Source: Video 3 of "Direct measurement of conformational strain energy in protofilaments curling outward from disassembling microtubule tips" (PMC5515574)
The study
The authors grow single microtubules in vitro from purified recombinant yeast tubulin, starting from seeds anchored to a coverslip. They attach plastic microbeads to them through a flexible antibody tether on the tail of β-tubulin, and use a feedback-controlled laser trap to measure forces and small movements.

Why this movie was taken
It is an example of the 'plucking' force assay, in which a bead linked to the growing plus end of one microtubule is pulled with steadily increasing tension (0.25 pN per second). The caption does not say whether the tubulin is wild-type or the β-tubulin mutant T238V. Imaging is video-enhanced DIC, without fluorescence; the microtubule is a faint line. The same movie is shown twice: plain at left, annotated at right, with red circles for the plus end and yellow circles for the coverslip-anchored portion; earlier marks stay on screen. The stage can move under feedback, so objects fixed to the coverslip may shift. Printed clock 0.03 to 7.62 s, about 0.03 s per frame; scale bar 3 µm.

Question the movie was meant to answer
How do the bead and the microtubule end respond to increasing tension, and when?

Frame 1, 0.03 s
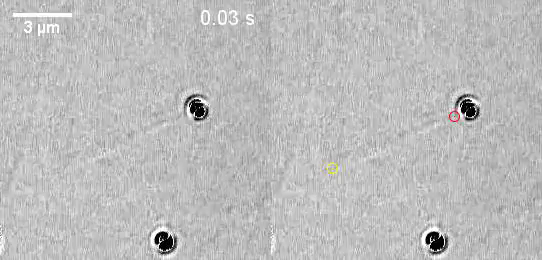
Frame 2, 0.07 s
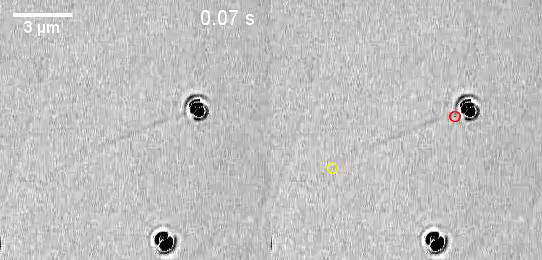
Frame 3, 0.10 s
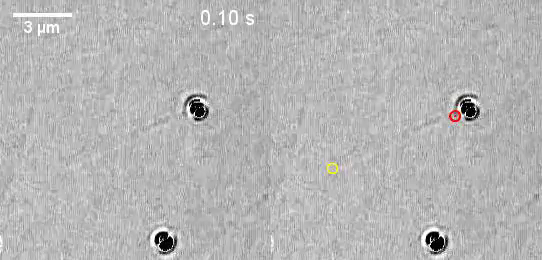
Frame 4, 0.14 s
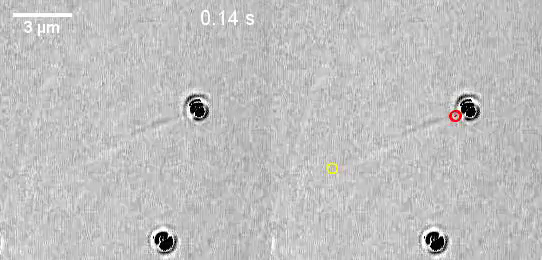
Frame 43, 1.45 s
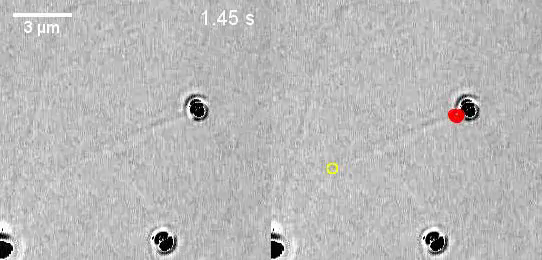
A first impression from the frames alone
The bead did not move during a nominal ramp, yet it rebounded about 95 nm on release. Seen: the trapped bead stayed within about 5 nm of its place for 2.9 s and the stuck bead moved by no more than about 5-10 nm. On release the bead jumped about 95 nm. Inference: with a fixed linear trap, 0.72 pN of added load moving the bead by less than about 5 nm implies a stiffness above roughly 0.14 pN/nm. A 95 nm rebound would then mean well over 10 pN. If the load was only a few pN, the bead should have crept visibly. So either the load was much larger than the notes inferred, or the ramp was not running for this whole stretch, or the trap itself moved while the tethered bead stayed put. Each reading changes the rupture force and how long the tip was held under load.

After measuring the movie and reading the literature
A pulled bead barely creeps, then snaps back
In one recording, a bead pulling on a microtubule end moved by no more than about 2 nm in 2.7 seconds of supposedly rising tension and then snapped back 94 nm, so either the pull was already strong or it was not rising at the stated rate, and the force record needed to tell which was not available.

The force record, stage record and trap stiffness for this clip were not available, so why the bead stays still is inferred. What it does is measured, in 1 of 1 plucking movie.

A trapped bead pulls on the growing end of an anchored microtubule until tubulin is torn off. The first reader saw almost no bead movement during the supposed ramp, then a jump of about 95 nm. That is correct. The creep is -0.7±0.3 nm/s over 2.7 s and the release step 94 nm. The same bead, once free, gives slopes with an SD of 0.5 nm/s, so the creep is not separable from zero. Injected drifts are recovered at unit gain, and in Video 2 the bead visibly moves 47 nm when the load is raised. A release step also occurs in 2 of 2 other movies, but neither is a ramp.

In a linear, fixed trap, creep divided by rebound equals loading rate divided by final force. At 0.25 pN/s, rupture at the wild-type mean of 8.3 pN predicts 8 nm of creep, about four null SDs from the data; rupture at 14 or 19 pN predicts 4.8 or 3.5 nm and cannot be firmly excluded. A running ramp therefore implies about 12 pN or more, as the reader suspected. Such loads exist here: the two example ramps are already at about 3.7 and 8.5 pN when plotting starts, and the trap can reach about 40 pN.

The count goes against a comfortable version of that. After release the tip shortens at about 1.8 µm/s, by the authors' circles and in the plain panel, which matches wild-type and not T238V. Only 2 or 3 of 24 published wild-type forces predict a creep within two SDs of mine at a noise SD of 0.5-0.7 nm/s; 9 of 24 do if slow drift doubles the noise. A paused ramp fits 3 to 18 times better than a running one drawn from the wild-type forces. The paper states the ramp plainly, so I leave the readings nearly level: running at high load about 50%, paused or slower about 40%. The stuck bead does not help: its drift changes sign and is as large after the stage halts. A moving trap is unlikely, because feedback moves the stage.

The assay and its preloaded ramps are in the source paper. This clip's creep and rebound are not plotted there, but one of 57 detachments cannot revise forces that were measured from the trap signal.

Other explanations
1. Ramp paused, limited or slower than nominal over the clip (about 40%). For: creep compatible with zero; typical wild-type forces with a running ramp fit poorly (2 to 11 of 24 within 2 SD across all settings); with a 10% prior the posterior for a pause is 0.26-0.67. Related assays hold ~1 pN before ramping (PMC7367685). Against: caption and Methods say tension increased until detachment. A ~1 pN hold would itself need a very soft trap for a 94 nm rebound.
2. Trap moved while the bead stayed put (under 3%). Load is set by moving the stage and the trap is focused at the field centre; the free bead's rest position is steady.
3. Tracking blind to slow drift (under 5%): injected drifts are recovered at unit gain.
4. Camera or chamber drift of 1-2 nm/s cancelling real creep (about 5%): free-bead slopes after release stay within about ±1 nm/s, but drift before release has no independent fixed reference.
5. Video 2's stiffness (4 pN / 65.5 nm = 0.061 pN/nm, load of about 6 pN) with a running ramp (under 2%): predicts about 4.1 nm/s. Stiffness differs between movies (Video 1 about 0.02), so it cannot be carried over.
6. T238V tubulin, which would remove the tension with a running ramp (under 3%): excluded by tip speed unless the clock is wrong.

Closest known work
Nearest, opened: PMC5515574 (source), Fig. 8d,e: the same 0.25 pN/s ramps, preloaded, ending in a drop to zero. Left over: bead creep and rebound of Video 3 itself.
PMC7367685 (opened, passages): ~1 pN preload held first, then 0.25 pN/s to rupture; kinetochore proteins instead of a His-tag antibody.
PMC9799970 (opened, passages): follow-up wave assay, force feedback by servo-controlled piezo stage; my search for 'pluck' returned no passage.
PMC9675032 (search result only): stiffness of Ndc80 attachments at shortening ends.

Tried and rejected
My first version gave a running ramp 60% and a pause 25%; weighing the creep against the 24 wild-type forces did not support that gap, so it is narrowed. I had also used the stuck bead's drift as weak support for a running ramp; it changes sign between thirds of the clip and is withdrawn. A thresholded centroid was too noisy (4-9 nm). The right panel has red circles beside the bead and was used only for the rebound. First post-halt stuck-bead tracking failed (SD 13 nm) and was redone (SD 2.8 nm, 103 of 104 frames). Radial profiles did not separate bead sizes well enough to infer stiffness. Thermal noise was not used for stiffness, since exposure averages it away (inference).

